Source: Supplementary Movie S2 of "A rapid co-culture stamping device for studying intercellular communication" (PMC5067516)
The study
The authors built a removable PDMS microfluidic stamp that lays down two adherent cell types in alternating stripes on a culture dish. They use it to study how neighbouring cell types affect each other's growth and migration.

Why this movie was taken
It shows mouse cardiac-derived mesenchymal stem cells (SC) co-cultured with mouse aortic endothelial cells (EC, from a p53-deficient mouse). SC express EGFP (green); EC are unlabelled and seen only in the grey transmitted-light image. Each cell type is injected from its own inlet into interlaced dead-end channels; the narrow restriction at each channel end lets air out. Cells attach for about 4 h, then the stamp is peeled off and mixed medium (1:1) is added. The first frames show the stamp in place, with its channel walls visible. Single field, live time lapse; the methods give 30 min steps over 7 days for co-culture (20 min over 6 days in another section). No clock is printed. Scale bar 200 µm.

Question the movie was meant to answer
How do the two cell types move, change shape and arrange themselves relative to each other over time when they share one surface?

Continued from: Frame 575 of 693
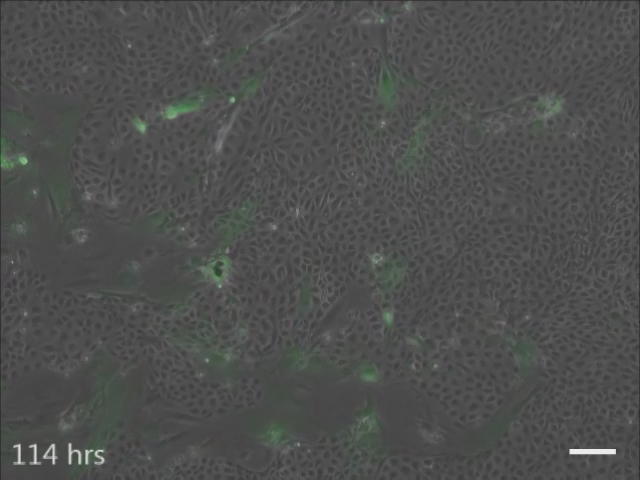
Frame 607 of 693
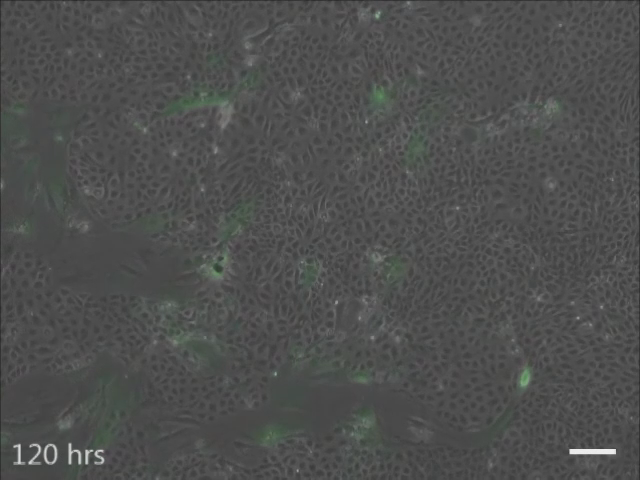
The trapped SC are giving way at their weakest points, the tips and thin tethers, while the EC close in behind them. The SC arm curving around a lower EC island narrows, and its broad, dim tip contracts over a few hours into a bright oval with refractile fragments trailing behind. Adhesion there probably failed under EC crowding and the cell's own tension. The dark central SC wedge holds at first, then shrinks quickly to a remnant among refractile bodies, which could be dying or lifted cells. A small SC above it rounds to a bright dot and disappears, favouring detachment or death. Another SC higher up withdraws its long tail into a compact patch.

The contracted SC streak in the upper EC island instead stretches into a longer, dimmer spindle, so my suggestion of its early death looks unlikely; only its bright fragment fades away. Broad SC areas persist. The bright bodies in one shift toward the field edge and vanish, so I cannot say whether they stayed attached.

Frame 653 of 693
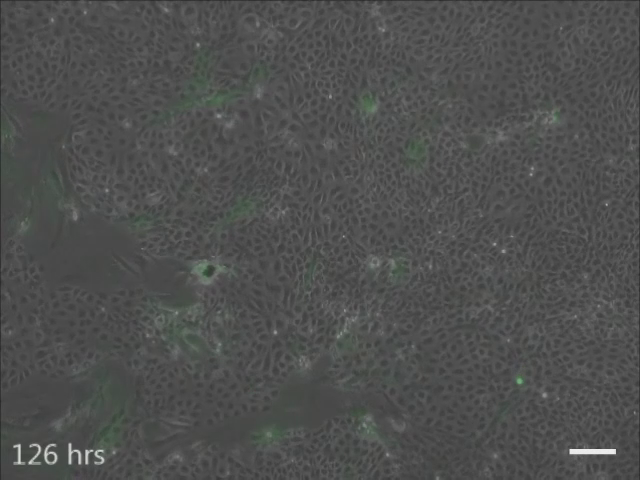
The EC are now eroding even a broad SC territory, so anchorage shared among neighbours slows SC loss without preventing it. The large lower SC area first loses its thin arm as EC fill the arm's path, then late on its blunt upper edge recedes to a narrow wedge, with refractile cells at the new border. EC crowding and SC contraction probably act together, though EC crawling over or under flat SC could look similar.

The bright oval SC left by that arm stays compact for hours, then abruptly shrinks to a small EGFP-positive dot. Death or detachment fits better than recovery. The remaining dark central SC remnant also fills with refractile, then flat cells.

Other trapped SC remain adherent. The streak in the upper EC island fans into a dim, branched patch, while a small patch beyond the dark-cored clump is squeezed to a sliver. The clump's two dark bodies, slightly apart at the start, are pressed together again as its rim widens and draws out, showing continued remodelling.

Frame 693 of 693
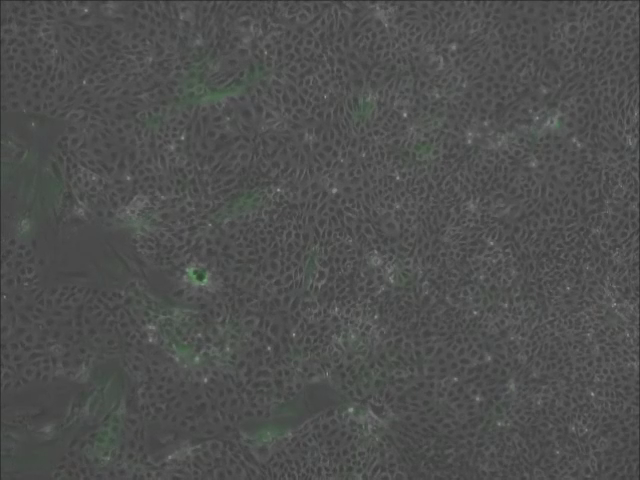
The EC end the movie dominating the shared surface, still closing in on the SC without dispersing among them. The large lower SC territory loses its blunt arm and most of its opposite flank over several hours, leaving a short wedge and thin remnants between packed EC. EGFP becomes clearer within the wedge, as if the retracting SC are thickening under EC crowding and their own tension. The SC area beside the dark-cored clump also pulls back, and EC fill in.

Survival remains local. The clump quickly retracts its skirt into a compact ring around the same two dark bodies, which it still carries. One SC in the pocket below brightens briefly, then re-spreads, while the streak in the upper EC island draws into a curved, brighter band. The small EGFP dot left by the failed arm persists for about five hours, then vanishes, supporting death or detachment.

Continued EC division, probably favoured by p53 loss, best explains the takeover, since the SC also divided but did not hold their ground. This movie alone cannot show whether EC signals also harm SC.

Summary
Adhesion, cell tension and division decide how the two populations share this surface. The printed clock steps 6 h every 30 frames, or 12 min per frame. Before stamp removal, the SC begin spreading ahead of the EC (frames 1 to 13). After release (by frame 15, about 3 h), most cells stay in their stripes; the SC flatten from clumps into dim patches and spindles, while the EC flatten in place and begin to divide by about 5 to 7 h (frames 27 to 35). Between about 15 and 40 h (frames 75 to 199), EC groups grow into cohesive islands, with refractile doublets that flatten into extra cells. SC divide too: flat, almost invisible cells round up, regain bright EGFP and re-spread as two (frames 197 to 203 and repeatedly later). Island edges meet SC spindles from about 38 h. From about 58 to 93 h (frames 291 to 467), the islands fuse while SC hold broad territories and narrow barriers. Afterwards the narrow SC bands fail, then broad areas shrink. By the last frame, about 138 h, the EC cover most of the field, leaving SC pockets and edge territories.

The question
The movie answers this partly. It clearly shows the shapes and final arrangement. SC become broad or spindle-shaped, extend between stripes and rearrange individually (frames 25, 75, 199). They also align into cord-like bundles between EC sheets (frames 455 to 511), the structure the authors' caption highlights, and these cords then break up. EC remain compact, expand as cohesive islands and fuse (frames 199, 291, 467). The original stripes disappear, but the cells stay largely sorted, with SC squeezed into bands and pockets (frames 467, 539, 693). EC division contributes clearly, but its share relative to crawling is not measured here; in the authors' Movie S3, tracked EC wander only a few hundred micrometres in 84 h. Neither this movie nor its two companions shows one cell type alone, so none tells whether neighbours change each other's behaviour. Flattening hides EGFP, which makes some flat cells' identity uncertain, and flat SC could persist beneath EC.

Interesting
First, narrow SC barriers become refractile and then break up, while broad SC areas resist longer (frames 467 to 653). EC crowding may compress or detach SC, a form of mechanical competition; intrinsic SC death is possible. In MDCK epithelium, crowding eliminates cells with raised p53 (PMC4848481), so EC without p53 might tolerate crowding better, which is a guess here. I am moderately confident about the sequence and unsure of the cause. Traction and death-reporter imaging, with p53-normal or division-blocked EC, would test it.

Second, one SC clump lasts throughout, alternating between a spread skirt and a contracted ring around two dark, EGFP-poor bodies (frames 25, 199, 467, 575, 693). They are darker than bare dish from the first frame to the last and travel with the clump, over 200 µm by frame 379, so they are probably dense objects, not holes. Persistence is clear; their nature and the role of contractility are guesses. Confocal imaging with nuclear and matrix staining and myosin inhibition would test both.

Third, SC and EC borders stay sharp, with aligned spindles along them (frames 291, 467). Differential adhesion, repulsion or plain EC cohesion could explain this. I am confident of sorting, not mechanism. Stable SC labelling, cadherin perturbation and Eph/ephrin blockade could separate these.

Fourth, one EC appears to divide three ways (frames 25 to 35). Loss of p53 raises multipolar mitosis in other cells (PMC3208627). It is a single event without a nuclear label; histone imaging would settle it.

